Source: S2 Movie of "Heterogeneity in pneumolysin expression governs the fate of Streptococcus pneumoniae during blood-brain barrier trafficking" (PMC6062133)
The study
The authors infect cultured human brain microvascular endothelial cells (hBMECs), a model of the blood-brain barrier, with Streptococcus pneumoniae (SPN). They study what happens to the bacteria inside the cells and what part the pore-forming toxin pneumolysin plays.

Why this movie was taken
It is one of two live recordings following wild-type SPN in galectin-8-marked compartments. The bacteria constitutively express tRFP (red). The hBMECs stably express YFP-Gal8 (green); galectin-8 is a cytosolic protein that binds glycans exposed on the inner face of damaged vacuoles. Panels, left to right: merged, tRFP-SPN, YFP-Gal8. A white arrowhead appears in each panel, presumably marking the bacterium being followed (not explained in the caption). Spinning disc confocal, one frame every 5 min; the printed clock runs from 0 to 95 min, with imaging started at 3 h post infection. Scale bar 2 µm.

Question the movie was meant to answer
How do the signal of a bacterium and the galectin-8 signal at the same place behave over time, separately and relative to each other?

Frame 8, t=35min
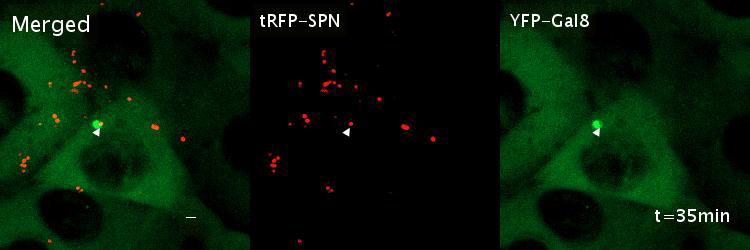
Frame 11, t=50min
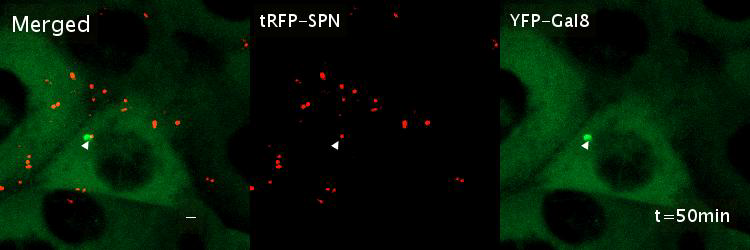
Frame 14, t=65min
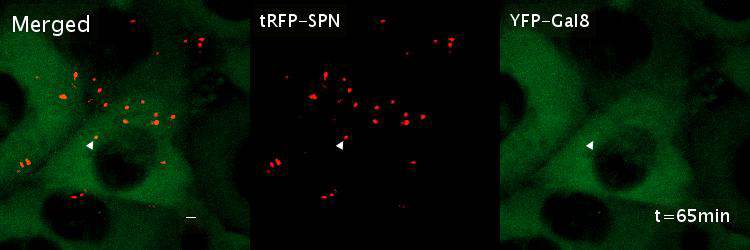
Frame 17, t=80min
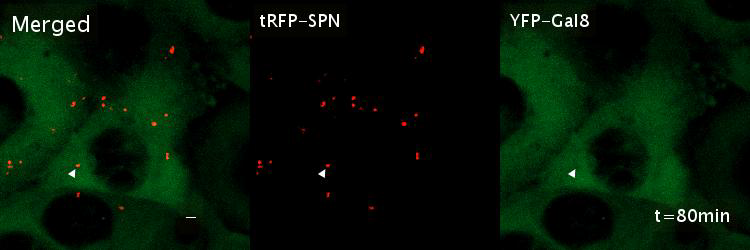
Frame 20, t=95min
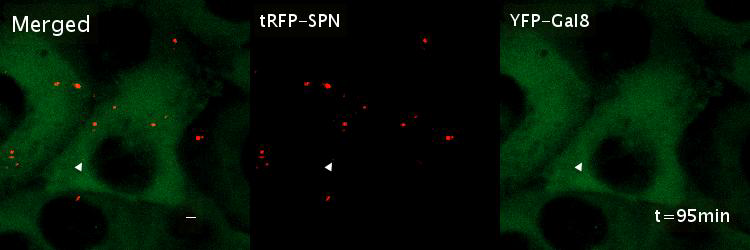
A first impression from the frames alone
The compartment loses galectin-8 about 25 min before the bacterium loses tRFP. Seen: YFP-Gal8 is concentrated from 0 to 50 min, shrinks and weakens at 55, is barely above cytosol at 60 and absent at 65. A tRFP spot is still present under the arrowhead up to 80 and is a speck at 85. The diffuse Gal8 pool stays, so the loss is local. Galectin-8 needs exposed glycans, so its loss means the glycans were removed, re-enclosed or degraded, or that YFP was quenched by acid. Inference: the damaged-membrane stage is transient and ends before the bacterium is destroyed, perhaps by autophagic capture or by shedding of the membrane into the cytosol. My companion-movie notes describe the reverse order for wild-type bacteria, so one cell line and strain may have two routes after damage.

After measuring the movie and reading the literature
Bacterium outlasts its damaged-compartment marker: already reported
One marked pneumococcus in one brain endothelial cell loses the galectin-8 signal of its damaged compartment about 25 minutes before its own red signal vanishes, which is the event the paper made this movie to show and reads as escape into the cytosol.

Untested first: this movie has no membrane, ubiquitin, LC3 or acidity marker and displays one plane, so neither the cause of galectin-8 loss nor the bacterium's final location can be proved from it. What can be checked is the order of two signals on one bacterium, and that order is as the first reader said (1 of 1 marked bacterium).

With the arrowhead masked, the Gal8 body is about four times brighter than nearby cytosol from 5 to 50 min, 2.2 times at 55 min and 1.5 at 60. Spot-free cytosol measured the same way gives a 95th percentile of about 1.6, so Gal8 is still there at 55 min and within noise from 60. The surrounding YFP does not change, so the loss is local. The red spot is still bright at 80 min (2615, against 2852 at 50), falls to 497 at 85 and is background at 90. The lag is 20 to 30 min at 5 min sampling.

The last Gal8 is a small patch touching the bacterium, which suits collapse of the damaged membrane better than a focus exit. Two measurements weaken the story. Another Gal8 body, without a bacterium, also vanishes early in this cell. And 42 of 164 steps of other red spots end without a partner nearby, so disappearance of red at 85 min is not by itself evidence of destruction.

S1, the only other movie with Gal8, does not repeat this (0 of 1). There red fades to about 45% while Gal8 stays bright to 180 min; then both drop together and some Gal8 remains. That is a different fate, but not a clean reversal.

Collapse of the compartment with escape to the cytosol is the best reading (about 70%), resting largely on other data in the paper: a rise of Gal8-negative ubiquitinated bacteria and membrane-free bacteria by electron microscopy. Capture by autophagy is a real alternative, because Gal8-negative, ubiquitin- and LC3-positive bacteria are the largest subset plotted at 6 h. Acid quenching of YFP is less likely, since Gal8 stays bright in a LysoTracker-positive compartment.

None of this is new. The source paper describes this event, citing this movie, shows its montage in Fig 3B, plots both signals in Fig 3C, and scores 57 bacteria as 60% cytosolic and 40% vacuolar. The nearest independent result is fragmentation and vanishing of galectin-3-marked Shigella vacuoles.

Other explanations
1. Autophagic capture or re-enclosure, with Gal8 degraded or YFP quenched by acid: about 15%. For: the paper finds Gal8-negative Ubq-positive LC3-positive bacteria at 6 h, about 8% of intracellular bacteria and the largest subset plotted (S6 Fig A; example in Fig 6G), and S3 shows LC3 building up on a ubiquitinated bacterium, so capture after Gal8 loss is common. Against: YFP-Gal8 stays bright on a LysoTracker-positive compartment with a Sytox-positive bacterium (Fig 2G,H), which argues against acid quenching as the cause. Not excluded for this bacterium.
2. Gal8 body left the focal plane or separated from the bacterium: about 12%. For: one plane shown; the body is larger than and beside the bacterium; a second Gal8 body without red in the same cell drops from 148 to 13 px between 5 and 15 min. Against: bacterium in focus through 55-65 min and shrinking attached patch.
3. Bleaching, display change or splice: below 2% for Gal8; cytosol is constant across the collapse.

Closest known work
PMC6062133 (source, opened): same movie, same order of loss, same two-route reading, quantified. Nothing is left as new.
PMC10844605 (opened, passages): Shigella vacuoles marked by galectin-3; remnants are pulled away along microtubules and 19% of damaged vacuoles fragment and vanish within 5-15 min. Same kind of event; different species, galectin and cell.
PMC8629118 (opened, passages): Salmonella with Gal8-positive membrane fragments recruit phagophores, naked bacteria do not; electron microscopy, not in time.
PMC7416114 (opened, passages): galectin-8 appears abruptly after sphingomyelin exposure; arrival, not loss.
PMC6957511 (opened, passages): pneumococcal LC3 vacuoles in fibroblasts; cites the source for cytosolic escape; no live Gal8 loss in the passages read.

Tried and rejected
First automated measurement took the arrowhead as signal; redone masked and weak spots listed directly. Noise floor, loss rate of other red spots, and S1 red floor measured on checking. My earlier statement that S1 shows a fully reversed order is withdrawn. S1 late red (450-770) is mostly not separable from its own floor (95th percentile 275-816), so 'red persists to the end in S1' is not claimed. Faster movement after Gal8 loss rejected, as an equal step occurs before it. The early vanishing of a bacterium-free Gal8 body cannot be told from focus exit.

